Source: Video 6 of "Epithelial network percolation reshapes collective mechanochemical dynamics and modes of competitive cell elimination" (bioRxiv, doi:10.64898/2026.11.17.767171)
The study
The authors mix control MDCK (dog kidney epithelial) cells with DNA-damaged MDCK cells and ask how the mixture affects ERK signalling and cell behaviour across the sheet. Damaged cells ("MWO") were treated with mitomycin C for 1 h and washed; control cells ("DWO") received DMSO and were washed in the same way.

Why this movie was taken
It is a long recording of one 1:1 DWO–MWO co-culture, with imaging started 2.5 days after seeding. MWO cells are shown in magenta (Lifeact–mCherry label). DWO cells carry a nuclear ERK FRET biosensor (EKAREV-NLS), so they appear as coloured nuclei: hue gives the FRET/CFP ratio (ERK activity) and brightness gives FRET signal intensity. No colour bar is in the frames; blue is presumably low and green to yellow to red higher. Single panel, live confocal imaging. The printed clock runs from −800 to 1200 min, about 10 min per frame; zero is a reference time set by the authors, not the start of culture. Scale bar 200 µm.

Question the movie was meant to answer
How do ERK activity in the control cells and the arrangement of the two cell populations behave over time, and are they related?

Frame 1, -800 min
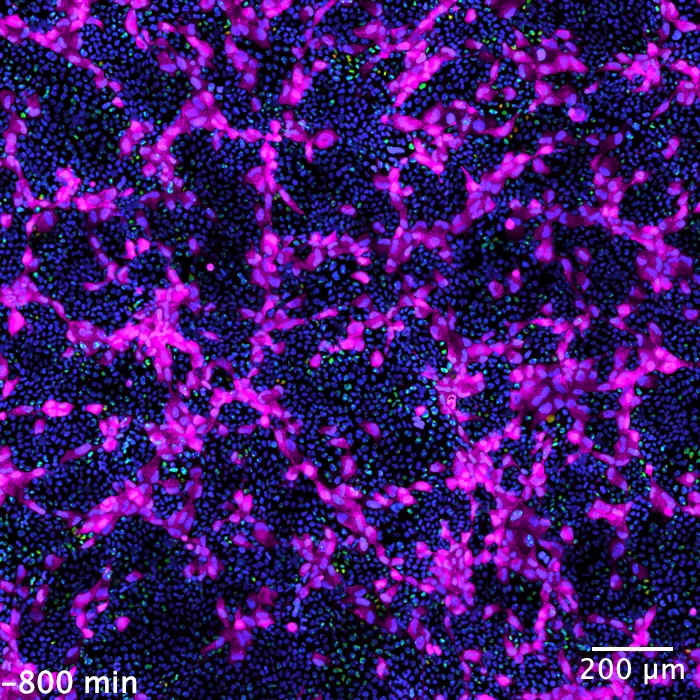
Two populations of one kidney epithelium share this confluent sheet. Mitomycin C crosslinks DNA, so MWO cells should stop dividing while continuing to grow and spread; DWO cells can keep proliferating and packing until crowding restrains them. In MDCK sheets generally, ERK activity travels between neighbours as waves: a stretched or contracting cell activates ERK in the next through EGFR ligand shedding, and ERK in turn drives contraction and migration. The experiment asks whether such signalling in DWO cells is linked to how the two populations arrange themselves.

At this point the populations are already partly sorted. MWO cells, with broad bodies and enlarged nuclei, are joined into branching cords and clumps, some with tapered, seemingly stretched ends, around compact domains of small DWO nuclei. DWO cells clearly outnumber MWO despite 1:1 mixing, as expected if only they kept dividing, though MWO loss could contribute. ERK is low in most DWO nuclei; higher ratios appear in scattered single cells and small groups, some beside MWO cords and others well inside DWO domains, with no coherent wavefront. The violet nuclei in MWO cells suggest that they carry sensor signal too, but the Lifeact overlay makes their ERK state unreadable. One frame cannot show whether the cords are still forming or already stable.

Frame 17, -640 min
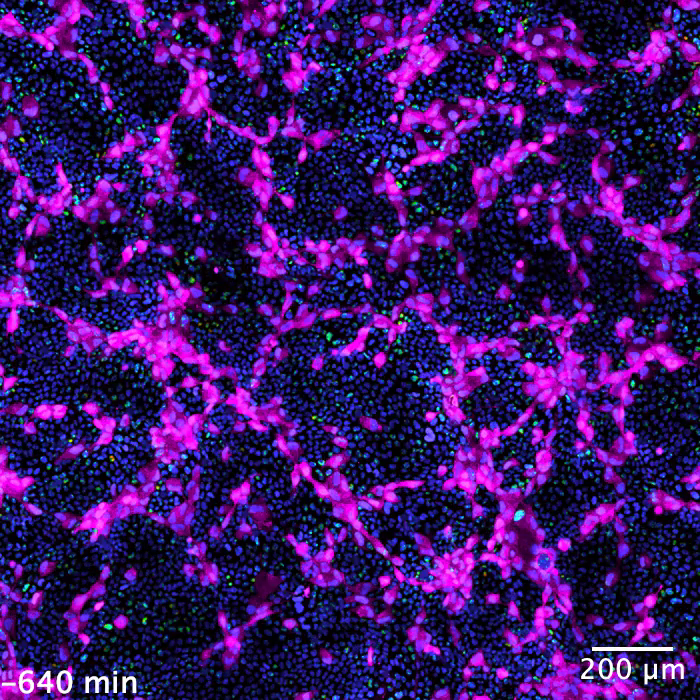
The MWO network is still remodelling, but slowly: its main cords and junctions persist while the cells within them draw together. Broad, thinly spread MWO cells narrow, and a loose patch right of centre gathers into a dense star-shaped cluster with arms reaching to its neighbours. In the upper right, a weak bridge between two cords thins into separated cells as DWO nuclei fill the space. Brighter Lifeact in the compacted regions fits thicker, more crowded cells, though more F-actin per cell is possible. Cord contraction, MWO cells preferring one another's contacts, and squeezing by crowded DWO domains could each produce this.

ERK activity in DWO cells remains sparse and brief. A small active group between the upper-right cords fades, while others appear near a neighbouring MWO cluster; no front crosses the sheet. Most DWO nuclei stay low while the cords compact, so this stage of sorting does not seem to need sheet-wide ERK activation, although local pulses could still contribute.

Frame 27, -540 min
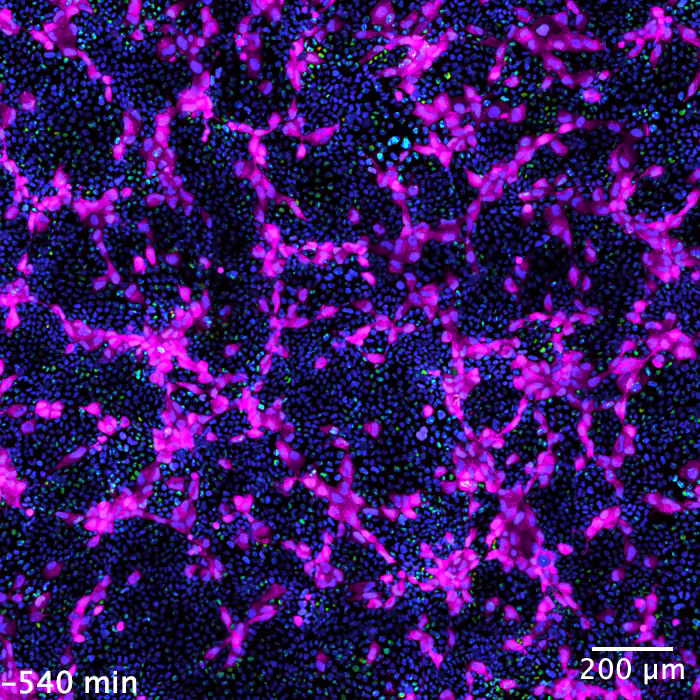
The MWO network is now exchanging connections as well as compacting. The long diagonal cord thins at several points, and its lower end withdraws from the neighbouring cluster to leave a tapered tip. Just left of centre, scattered MWO cells line up into a more continuous vertical strand. The upper-right diagonal cord becomes longer and straighter, suggesting tension along it, although shear from the surrounding DWO cells could also align it. Compaction is not universal: near this cord's far end, MWO cells spread into a broad, thin patch.

ERK activation stays local and shifts between sites. DWO nuclei in the upper-centre gap gradually become more active, ending with a tight group of enlarged, high-ratio nuclei beside MWO cells. These nuclei already looked large before the rise, so they may belong to stretched DWO cells or to sensor-positive cells with weak Lifeact. Elsewhere most DWO nuclei remain low, including beside remodelling cords, so proximity to MWO cells alone does not sustain ERK activity.

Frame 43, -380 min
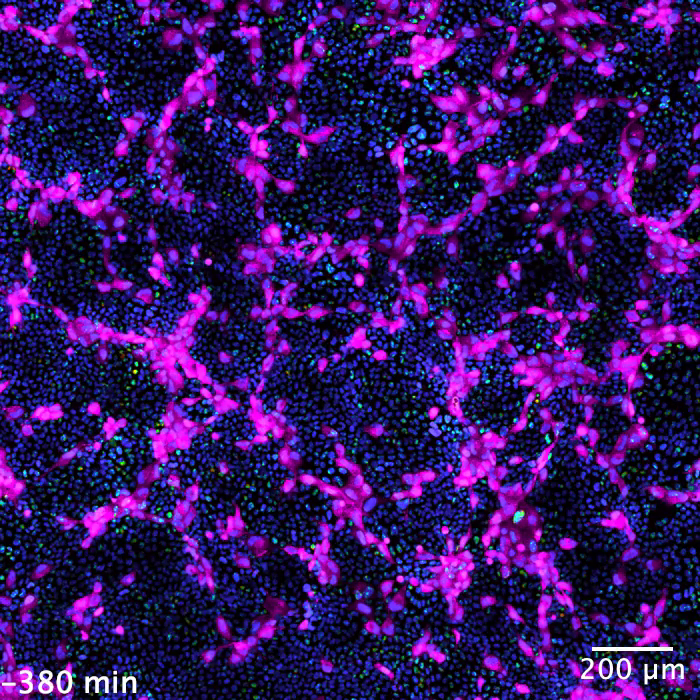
The MWO network keeps its overall layout while individual links turn over. The broad, thin patch at the far end of the upper-right cord does not last: its cells narrow, the vertical cord there condenses, and the neighbouring lateral bridge breaks into separate MWO cells with small DWO nuclei between them. Further left, a short MWO strand reaches upward and becomes a straight, tapered column. Cords probably persist where tension and MWO contacts hold, and split where DWO cells push between them, although the frames measure no forces.

The enlarged nuclei in the upper-centre gap lose most of their high ratio over about the first hour, while remaining large. The MWO column then reaches their edge, but one such sequence cannot show that ERK guided it. Within the lower-right MWO cluster, one large nucleus reads strongly high, so the Lifeact overlay does not hide every sensor signal; whether that nucleus belongs to an MWO cell is unclear. Most DWO nuclei stay low, with no wavefront evident.

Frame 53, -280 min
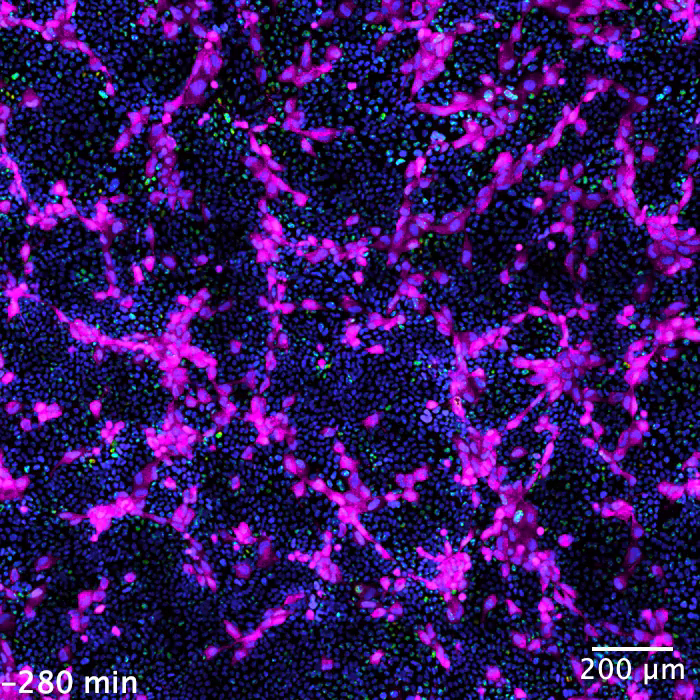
The MWO network is now closing gaps in some places while withdrawing in others, so its links remain provisional. Right of centre, an arm from one MWO cord meets a nearby row of cells and forms an arch around a small DWO domain. Left of centre, the vertical strand draws into a narrower, more continuous line, and a broad lower-centre group becomes a straight cord. The upper-centre column instead shortens and thickens, losing its fine tip; its advance was therefore temporary, which weakens the idea that the neighbouring active nuclei had guided lasting growth. Contractility within cords, with MWO–MWO adhesion holding new contacts, would explain both outcomes.

ERK activity flares again in the upper-centre gap midway through, then shifts, ending with high ratios in large nuclei within the adjacent MWO cluster and a new patch further left. The bright lower-right nucleus falls low by about -340 min and flares again at the end, so its activity is pulsatile, the two flares lying about 90 min apart. Most DWO nuclei stay low, even where new links form, and no sheet-wide front appears.

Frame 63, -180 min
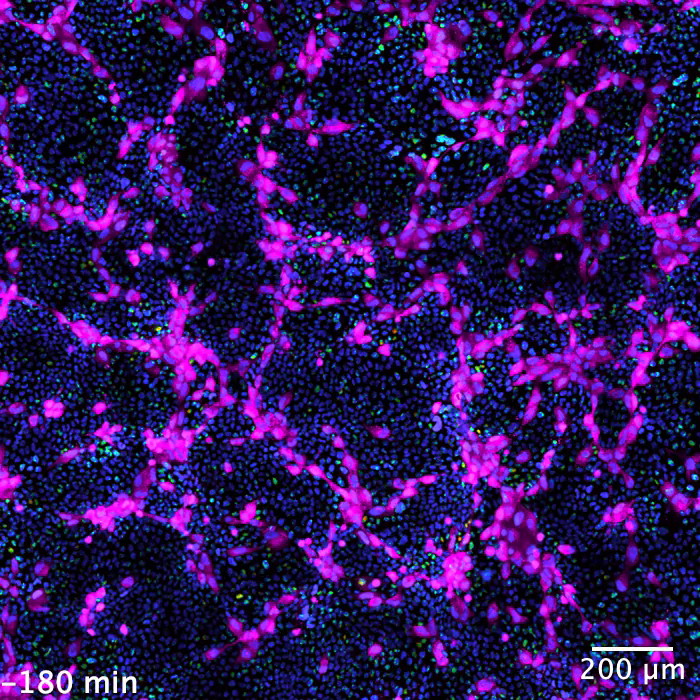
The MWO network exchanges links without becoming more connected overall. The vertical strand left of centre slants as its lower part draws into line and joins the lower-centre cord in one nearly unbroken path. Separate MWO patches near the centre merge into a curved arm meeting the right-of-centre cord, but the star-shaped cluster's long lower arm splits into isolated cells. New joins probably hold when MWO contacts transmit tension along the cord; failed arms may have been pulled thin or wedged apart by DWO cells. MWO area meanwhile keeps shrinking slowly, so the cords are thinning as they rearrange.

In the upper-centre gap, an MWO process thins and extends toward the nearby column, forming a fine bridge. The large nuclei there dim, then regain high ratios late as it extends. Local stretch could drive both, but the order does not establish that ERK guides the process. The bright nucleus in the lower-right cluster flares again about 80 min after its previous flare and then fades, so its pulses recur fairly regularly. Most DWO nuclei remain low, and major rearrangements still proceed without a sheet-wide ERK front.

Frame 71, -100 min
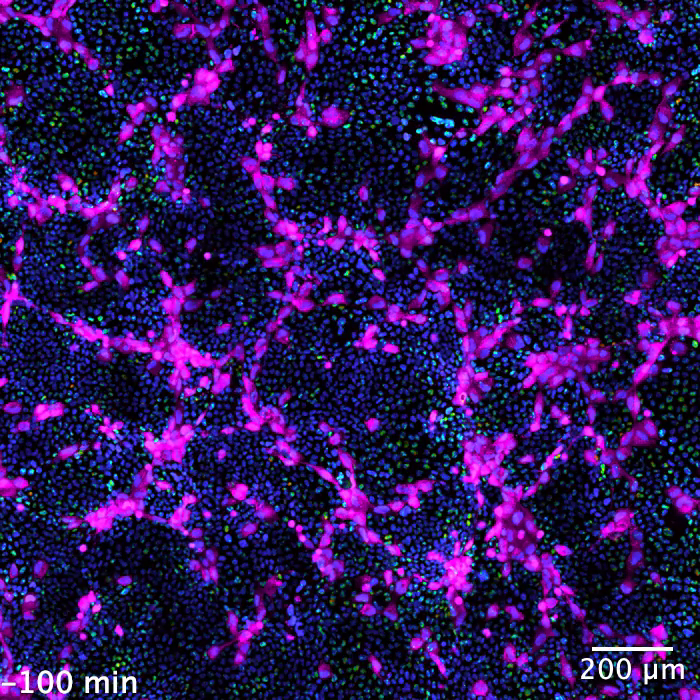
The MWO network now starts to lose its long-range connection, as fine links break faster than they are remade. The largest joined piece of MWO tissue shrinks, so most DWO domains now open into one another through gaps in the cords. The star-shaped cluster draws its arms in and becomes a compact oval mass, consistent with actomyosin contractility and strong MWO–MWO adhesion. In the upper-centre gap, the fine bridge thins and largely parts late in the interval. The curved arm near the centre, which looked merged last time, splits into separate patches, so that join was temporary. Links may fail when contracting nodes overstretch them, or when DWO cells wedge in.

The large nuclei in the gap peak in ratio at about -140 min while the bridge thins, then partly dim as it gives way. This fits stretch-linked ERK activity but is only a correlation. The lower-right cluster's nucleus flares again midway and fades. Active DWO nuclei become commoner in the upper-left tissue, around the upper-right diagonal cord and beside the gap in the right-of-centre cord; they remain scattered, without a clear travelling front.

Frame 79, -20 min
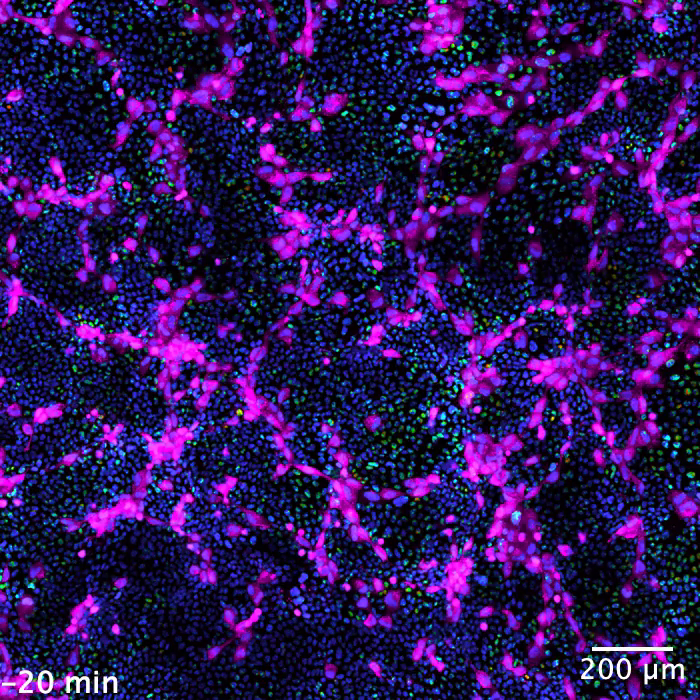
The MWO network remakes a few links it recently lost but keeps fragmenting overall, and DWO domains stay open to one another. DWO nuclei spread into the upper-centre gap, and its large nuclei lose their high ratios by about midway without an obvious change of shape. An MWO process there thins and reaches back toward the column, nearly restoring the fine bridge, yet most of these nuclei stay low. Bridge extension and high ERK can therefore separate, which weakens the earlier stretch link; local crowding may matter more. Right of centre, an arm joins the neighbouring row to make a continuous arch, and the strand left of centre consolidates, probably through contractility and MWO adhesion.

ERK activity redistributes regionally: active DWO nuclei thin out in the upper-left domain but become commoner along the right-hand cords and right edge late on. Waves could produce this, but no front can be followed. The lower-right cluster's nucleus flares again near the end, about 100 min after its last flare, while no matching pulse appears in the DWO cells around it. It therefore pulses before they do anything collective.

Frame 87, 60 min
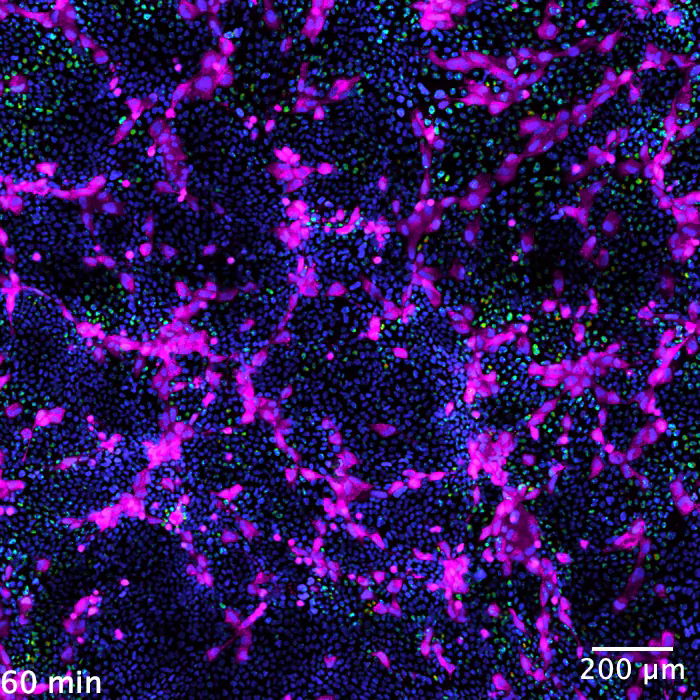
The sheet quiets unevenly: ERK activity falls in several DWO domain interiors while persisting near some MWO cords. The large central domain and the one above it had many scattered active nuclei; both end mostly low, with higher ratios remaining beside the right-of-centre cord and among the central MWO patches. The lower-left domain instead rises diffusely around 10 min, then quiets in its interior while its left margin stays active. A passing wave is possible, but dispersed pulses would look similar.

MWO links remain provisional. In the upper-centre gap, the fine bridge is lost again and the right-of-centre arch opens, yet the column below extends a tapered tip upward late on. The large nuclei there flare at about 10–30 min and are fading as the tip lengthens, so ERK could precede extension, though earlier sequences were inconsistent. The star-shaped cluster spreads short arms again, showing that its compaction was reversible, probably through shifting contractility and protrusion. The lower-right cluster's nucleus falls back, continuing its pulsing.

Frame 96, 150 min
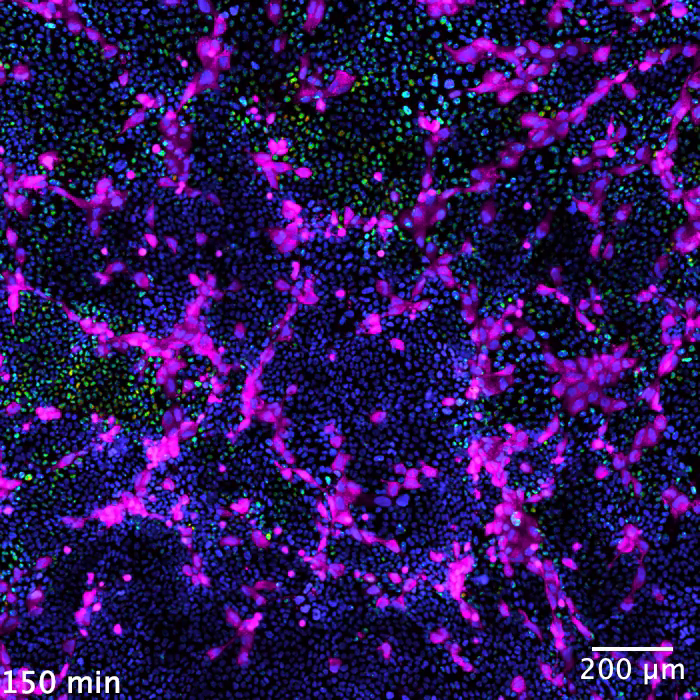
ERK signalling in the DWO population now becomes collective. Within 20 min of the previous lull, moderate activity spreads through domain interiors from the upper left to the centre and lower right, then reaches the bottom margin by about 90–100 min. The central domain retains an active patch in its lower interior at 120 min, but is almost uniformly low by 140 min. By 150 min the left domain and upper-centre region have lit up instead. This sequence fits waves relayed between DWO neighbours, probably by EGFR ligands and mechanical coupling, although near-synchronous domain pulses remain possible.

The MWO scaffold survives this burst with only local remodelling: the star-shaped cluster broadens, the lower-centre side arm fragments, and the upper-centre column loses its upward tip. The large nuclei above that column become active again only after the tip has withdrawn, further weakening any simple link between ERK and extension. The lower-right cluster's nucleus flares again and remains high.

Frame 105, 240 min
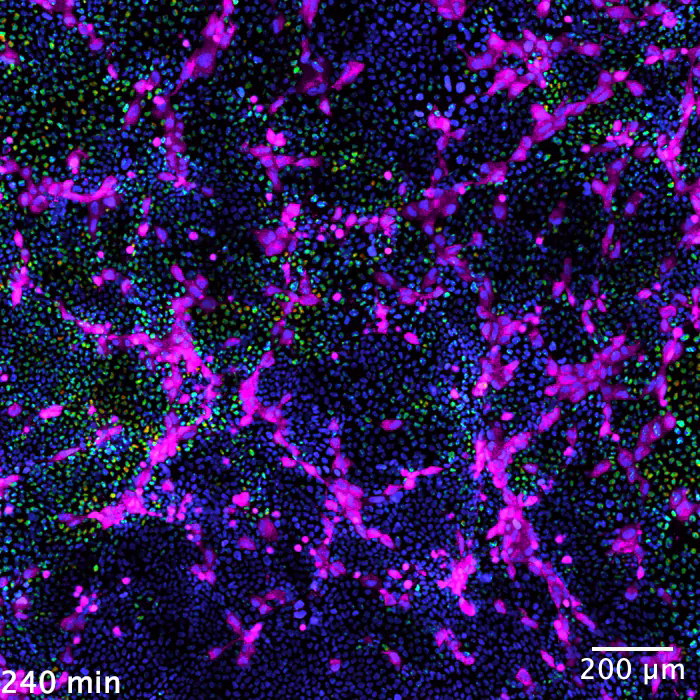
ERK signalling in the DWO sheet now recurs as displaced bouts of activity. Upper-centre activity spreads down into the central domain by 160–170 min, though that domain was low at 150, then moves through its lower part and fires the bottom tissue at 180–200. The left domain fires at 150–170, falls low by 200–220, then fires again at 230–240, after the upper-left tissue has lit from its outer corner at 200–220; the right edge joins at 230–240. Neighbour-to-neighbour relay fits, but the apparent advance, several hundred micrometres in 40 min, outpaces the few µm/min typical of MDCK waves at wounds, so phase-shifted pulsing across domains may contribute. The quiet gap probably reflects negative feedback on the pathway.

MWO cords change less than the ERK pattern: the strand left of centre breaks near its top, the lower-centre side arm rejoins into a tapered process, and the star-shaped cluster narrows. Activity appears on both sides of persisting cords, which therefore do not confine it to one domain. The large upper-centre nuclei and the lower-right cluster's nucleus end low.

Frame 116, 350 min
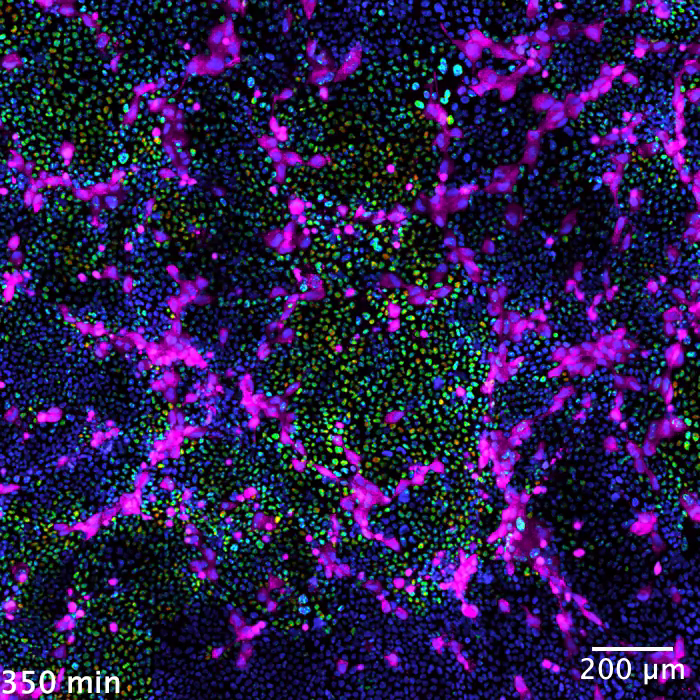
DWO cells now cycle through ERK activity repeatedly, with a delay between domains, and a travelling front can be followed for the first time. The left domain, active at 240 min, quiets as activity shifts through the lower centre and bottom tissue at 260–280. After a lull near 300, the left margin and upper-left corner fire at 310; the active region then expands inward, fills the upper-left tissue by 320–330, bends through the upper-centre and lower-left tissue by 340, and takes in the central domain by 350 while the left falls low. Firing returns roughly every 70–90 min. This continuous advance favours waves relayed between DWO neighbours, each followed by feedback inhibition, although phase-shifted local pulsing could still contribute. The upper-right tissue barely takes part.

The right-of-centre MWO cord now separates opposite phases: cells on its right side are moderately active at 330 while the central domain is low, then the contrast reverses. It may delay or weaken relay, although density differences could do the same.

MWO remodelling stays slower: the strand left of centre fragments while the lower-centre side arm fuses into its cord. The large upper-centre nuclei flare at 260–280 and again at 350; the lower-right cluster's nucleus also returns high.

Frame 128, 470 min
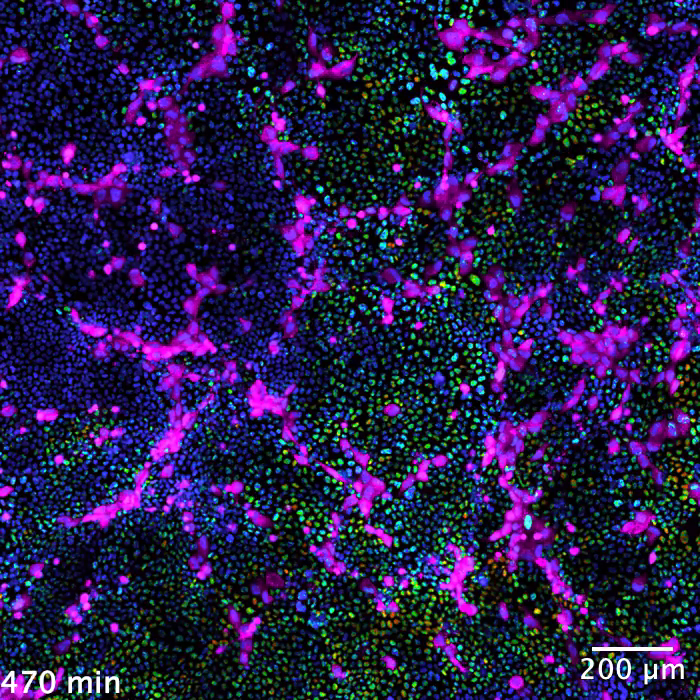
ERK activity in the DWO cells now retraces the previous cycle's path, so the bouts look organised rather than independent. As the central domain fades, activity moves through the bottom tissue at 370 min, and the left domain fires at 390, about 80 min after its last bout. Upper-left tissue follows by 410–430, the upper-central and central domains by 450, and the right side and bottom by 470, while the left side and upper-left fall low. This order runs roughly clockwise around the left-of-centre MWO junction. A rotating relay wave, with feedback inhibition leaving a refractory tail, would explain it, but its speed, roughly 20 µm/min, still leaves a phase gradient among oscillating cells possible.

MWO cords do not block this activity: DWO cells left of the upper-centre column are active at 450 min, and those to its right by 470. The scaffold lags behind these cycles, with the lower-centre side arm detaching again and the strand left of centre consolidating. The large upper-centre nuclei dim by 430 and then recover with their neighbours, as if joining the collective rhythm.

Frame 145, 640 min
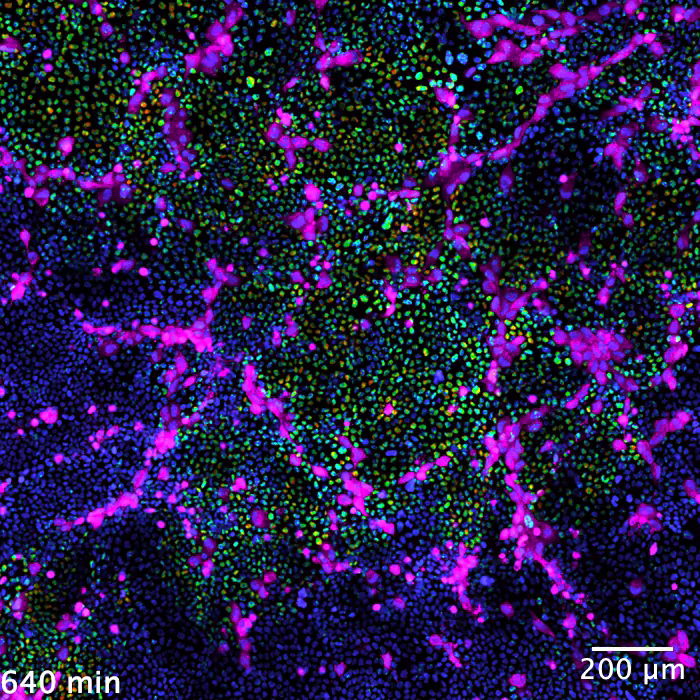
ERK activity in the DWO sheet keeps circulating, completing roughly two more turns in the same direction. The left domain fires at 500 min, upper-left and upper-centre tissue at 530, and the central domain and bottom tissue at 560; the left then relights at 580, the upper-left at 610, and by 640 activity reaches the centre again while left and bottom tissue are low. This repeatable clockwise order around the left-of-centre MWO junction strengthens the rotating-wave reading: active cells probably trigger neighbours through EGFR ligands and contraction, while negative feedback leaves a refractory wake. A stable phase gradient among oscillating cells is still possible. Each turn now takes about 90–100 min, slightly longer than the earlier 70–90.

MWO cords barely change within a turn. Over the whole interval the upper-right diagonal cord becomes slimmer and joins the column more continuously, while the strand left of centre breaks into patches. Rotation therefore continues despite MWO turnover. The large upper-centre nuclei dim and recover, ending high with the surrounding tissue.

